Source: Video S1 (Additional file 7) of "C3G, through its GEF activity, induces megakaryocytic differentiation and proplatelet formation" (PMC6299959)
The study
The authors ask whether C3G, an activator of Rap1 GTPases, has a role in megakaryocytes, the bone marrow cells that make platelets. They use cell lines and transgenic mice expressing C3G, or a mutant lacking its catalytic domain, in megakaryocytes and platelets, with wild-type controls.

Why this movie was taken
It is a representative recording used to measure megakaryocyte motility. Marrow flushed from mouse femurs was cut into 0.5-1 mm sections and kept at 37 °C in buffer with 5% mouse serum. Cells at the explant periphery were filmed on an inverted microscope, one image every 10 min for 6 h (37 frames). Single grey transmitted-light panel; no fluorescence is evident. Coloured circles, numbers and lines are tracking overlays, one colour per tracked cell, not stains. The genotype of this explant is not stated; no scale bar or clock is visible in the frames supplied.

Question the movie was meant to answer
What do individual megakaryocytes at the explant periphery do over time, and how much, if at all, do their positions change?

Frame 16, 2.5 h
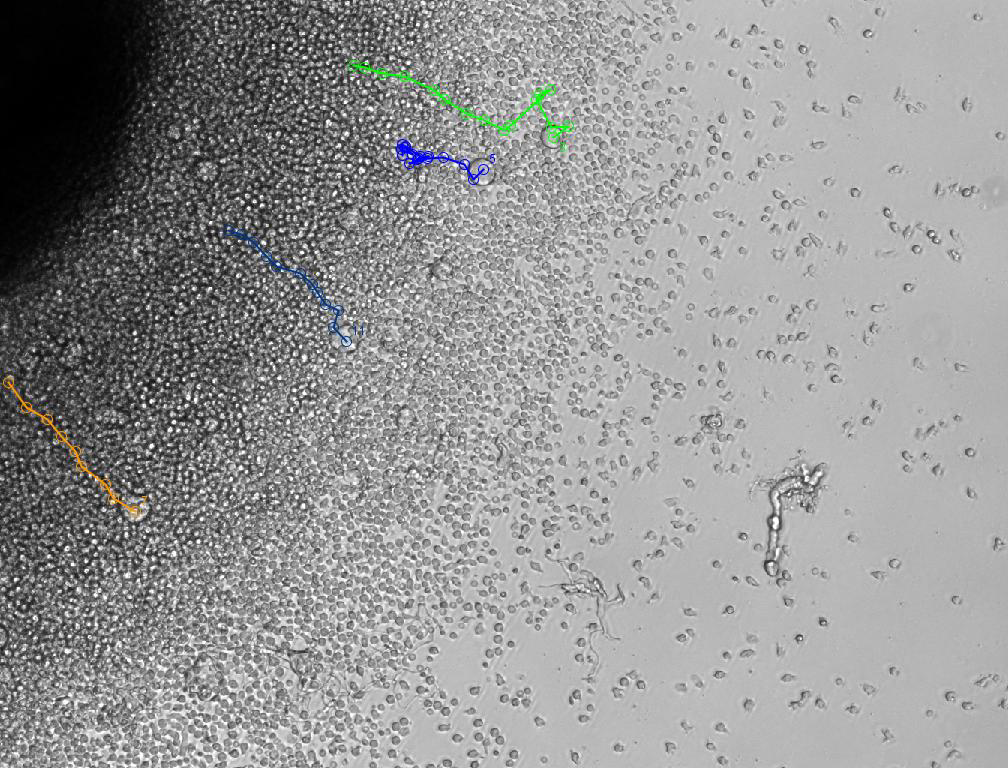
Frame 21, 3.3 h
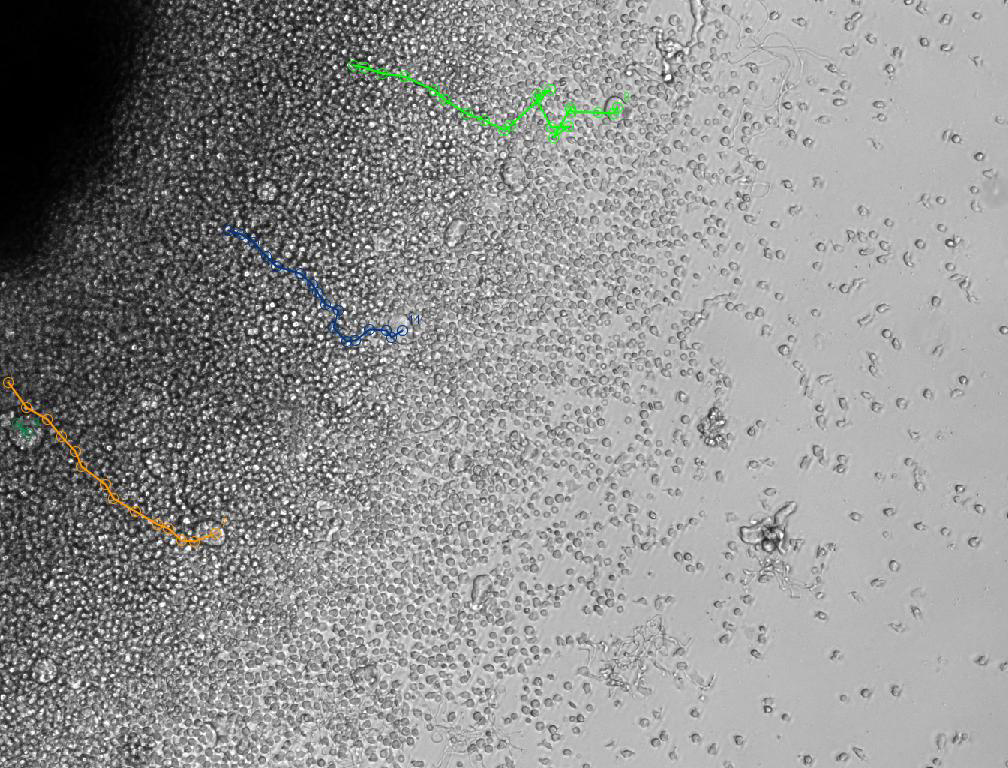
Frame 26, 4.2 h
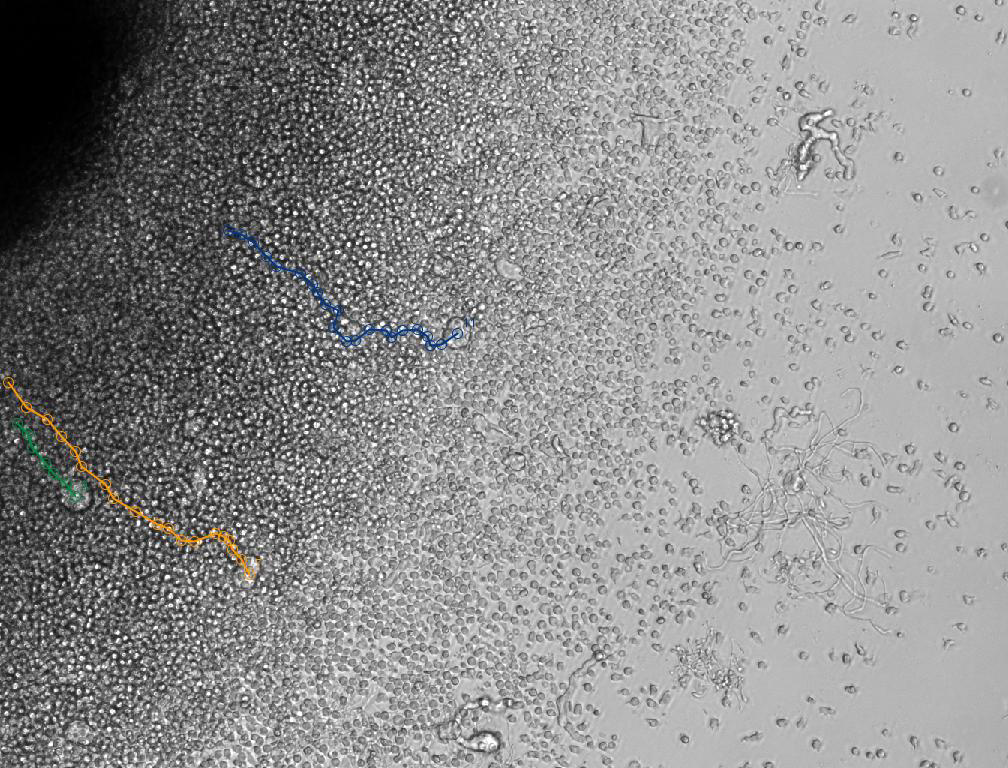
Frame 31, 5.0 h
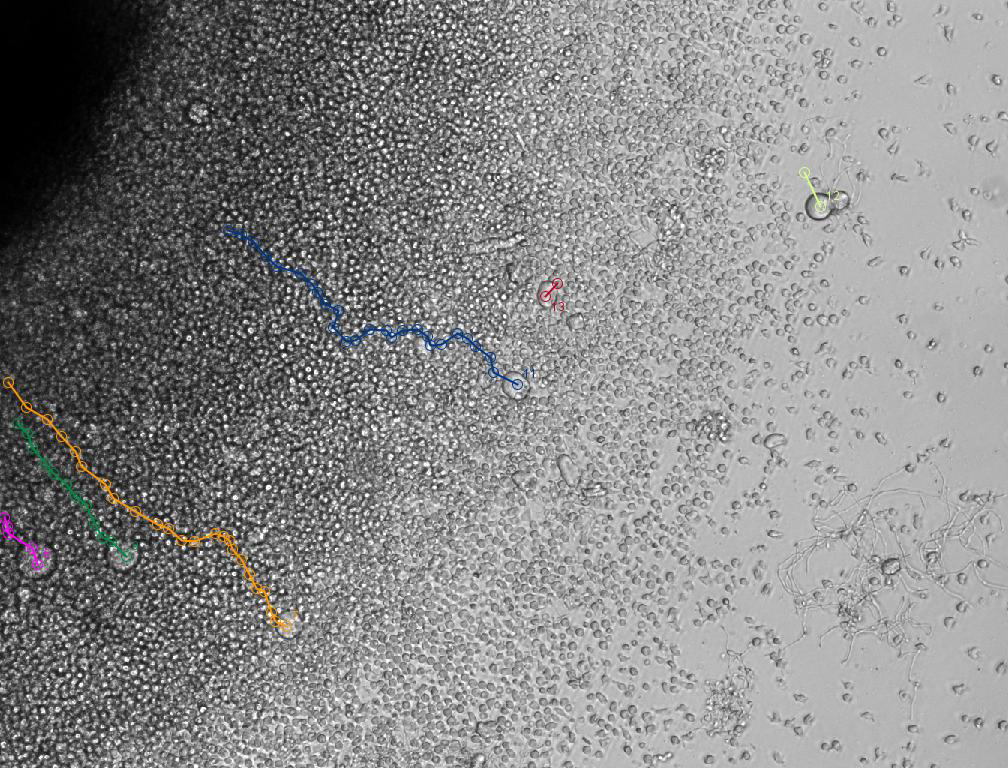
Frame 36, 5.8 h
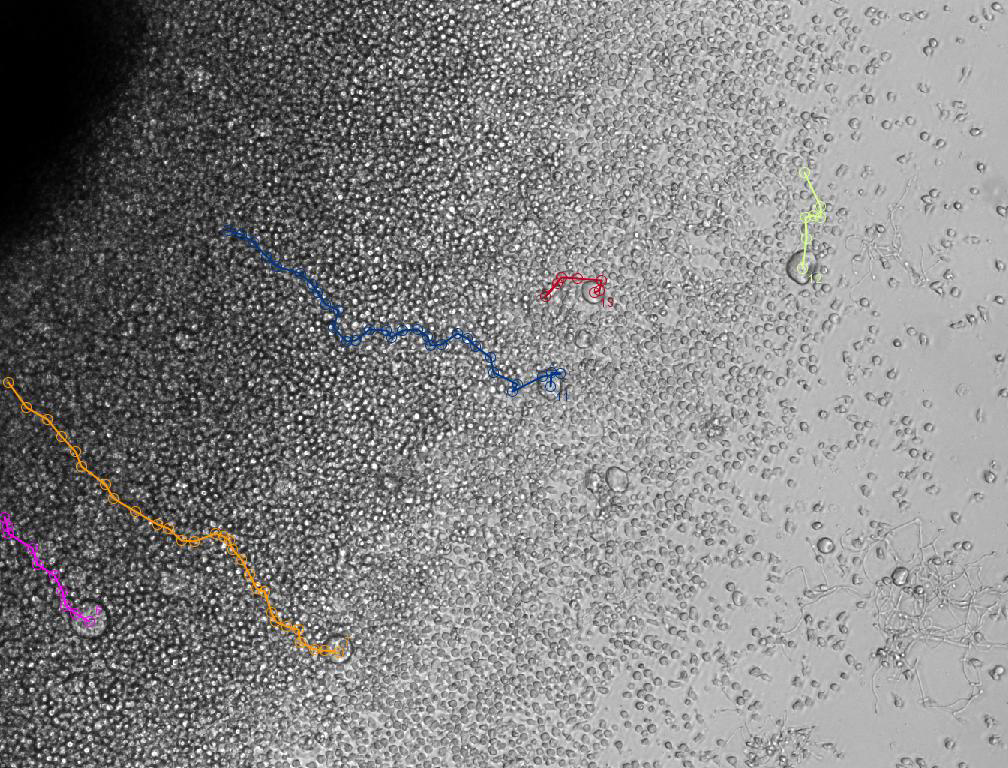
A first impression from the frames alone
The limbed phase is the mobile phase, and the track starts only after it. Seen: the limbed cell moves outward beyond the denser apron from about 3.2 to 3.8 h at roughly one diameter per 10 min, by eye about twice the early pace of cell 7. It slows sharply from about 4.0 to 4.7 h. Tracking begins only at 4.8 h, when it has become two joined spheres. Its fastest travel is therefore missing from its track. Inference: thick limbs may be pseudopods of a migrating megakaryocyte rather than early proplatelets, or may simply give flow more to act on. This is a motility mode the rounded-cell tracks would miss.

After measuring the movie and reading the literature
Fast limbed megakaryocytes left out of the tracks
Two platelet-forming cells with thick arms, untracked at the time, left the edge of one marrow fragment several times faster than the tracked round cells usually moved, but both nearly stopped while still armed, and the movie cannot show whether they crawled, drifted or were towed.

The cause of the motion is untested: flow on loose objects could not be measured, and a limb-direction test gave no clear answer.

Megakaryocytes released from marrow change from round, to thick-limbed, to finely branched. The first reader suggested that a thick-limbed cell, later labelled 12, moved fastest before its track began, and that its limbs might be pseudopods.

The observation holds. The cell enters at the top of the field at f19 and can be followed to f30, when it is two joined lobes and the overlay starts. Over f20-24 it moved 62, 43, 48 and 69 px per 10 min, then swung back and forth and slowed to 8-21 px by f27-30. The 12 other overlay tracks give a median step of 15 px; 1 of 177 steps reaches 43 px, and 0 of 141 windows exceeds 101 px net in 40 min, against 222 here. One round cell about 100 px away moved only 7-10 px per frame meanwhile, so the whole field was not drifting.

A second thick-limbed cell, never tracked, made a similar exit: about 300 px in 40 min. So 2 of 2 refractile limbed cells outran the tracked ones. But 2 of 2 also nearly stopped while limbed, one for over an hour, and a thin-limbed neighbour was slow throughout. Step size did not follow limb length in either cell. Limbs accompany the fast transit without ensuring it.

Is it crawling? Limb tips did not predict the next displacement over all steps (mean cosine -0.01, n=10, and -0.13, n=13). Against my reading, tip and travel did tend to agree in the second cell's 4 fast steps (0.52; 0.16 in cell 12's 6). Ten-minute sampling is too coarse to settle this. Fine proplatelet strands travelled near cell 12 and touched it at times, which allows towing or shared drift. Small cells decorrelate between frames, although the code recovered an imposed shift. I favour loosely attached cells displaced passively until they stick (45%, inferred), with towing (25%) and active migration (25%) open.

The source paper counts 'MKs with protrusions' (Fig. 6c) and plots velocity by genotype (Fig. 6a); I found no velocity by shape. The nearest opened paper, on Rasa3, used the same assay and measured released-cell velocity. What remains new is a sampling caution from two cells of one explant of unknown genotype: tracks restricted to round phases can miss large displacements. Whether this affects the published genotype comparison is not shown.

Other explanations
1. Active pseudopod-driven migration, about 25%. FOR: 2 of 2 cells outran tracked cells; outward bias; vigorous reshaping; tip-displacement cosine 0.52 in B's 4 fast steps. AGAINST: no tip-displacement relation over all 23 steps (pooled -0.08); both cells stall with limbs; 1 thin-limbed cell slow.
2. Towing by, or joint drift with, a thin proplatelet network, about 25%. FOR: fine strands enter just ahead of cell 12 at f18-19 and move from about (730,45) at f19 to (825,150) at f23 by eye, about 35 px/frame, similar to the cell; strands touch it at f22-25 and its smaller lobe at f30-32, then separate by f33-37. B also carries strands. Whether cell 12 owns the strands is unresolved; no mechanical link is shown. AGAINST: B's strands do not clearly lead.
3. Stage drift, missing frames or wrong identity, under 5%: cell 3 and the clump do not share the motion.
4. Centroid error from reshaping: explains much of f24-27, not the 222 px and about 300 px net transits.

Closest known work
Nearest: PMC4072513 (Rasa3; opened, passages). Same assay: mouse femur marrow explants, bright field every 10 min, distance and velocity of released megakaryocytes, spreading and proplatelet-forming cells counted. What is left as new: speed set against limb state, and a track that omits its fastest part, in two cells of one explant.
PMC6211653 (Brown 2018; opened, passages): in vivo large protrusions distinct from fine proplatelets, dynamic, attributed to membrane fusion and not conventional locomotion; not whole-cell travel on a dish.
PMC5527048 (Stegner 2017; opened, passages): MKs in intact marrow sessile (0.38 um/min), some shift of centre of mass during proplatelet formation. Differs: no released cells.
PMC5481742 and PMC9012751: search abstracts only.
Seven searches found no speed-by-shape analysis; the search covers only open titles and abstracts.

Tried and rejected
Two automatic masks failed (a check picked small cells; a check merged with apron); replaced by boxed masks, which still depend on hand-drawn boxes. First overlay-colour calibration failed; replaced by a new-ring detector. Tile correlation failed on real frames but passed an imposed-shift control: flow untested, not excluded. Template tracking of the still clump jumped to other objects, so its stillness rests on eye. 'Limbed phase = mobile phase' was rejected as a rule by stalled limbed frames in 2 of 2 cells and by the lack of correlation between step and limb length. The limb-direction test has no visible positive case in this movie, so its null is weak.

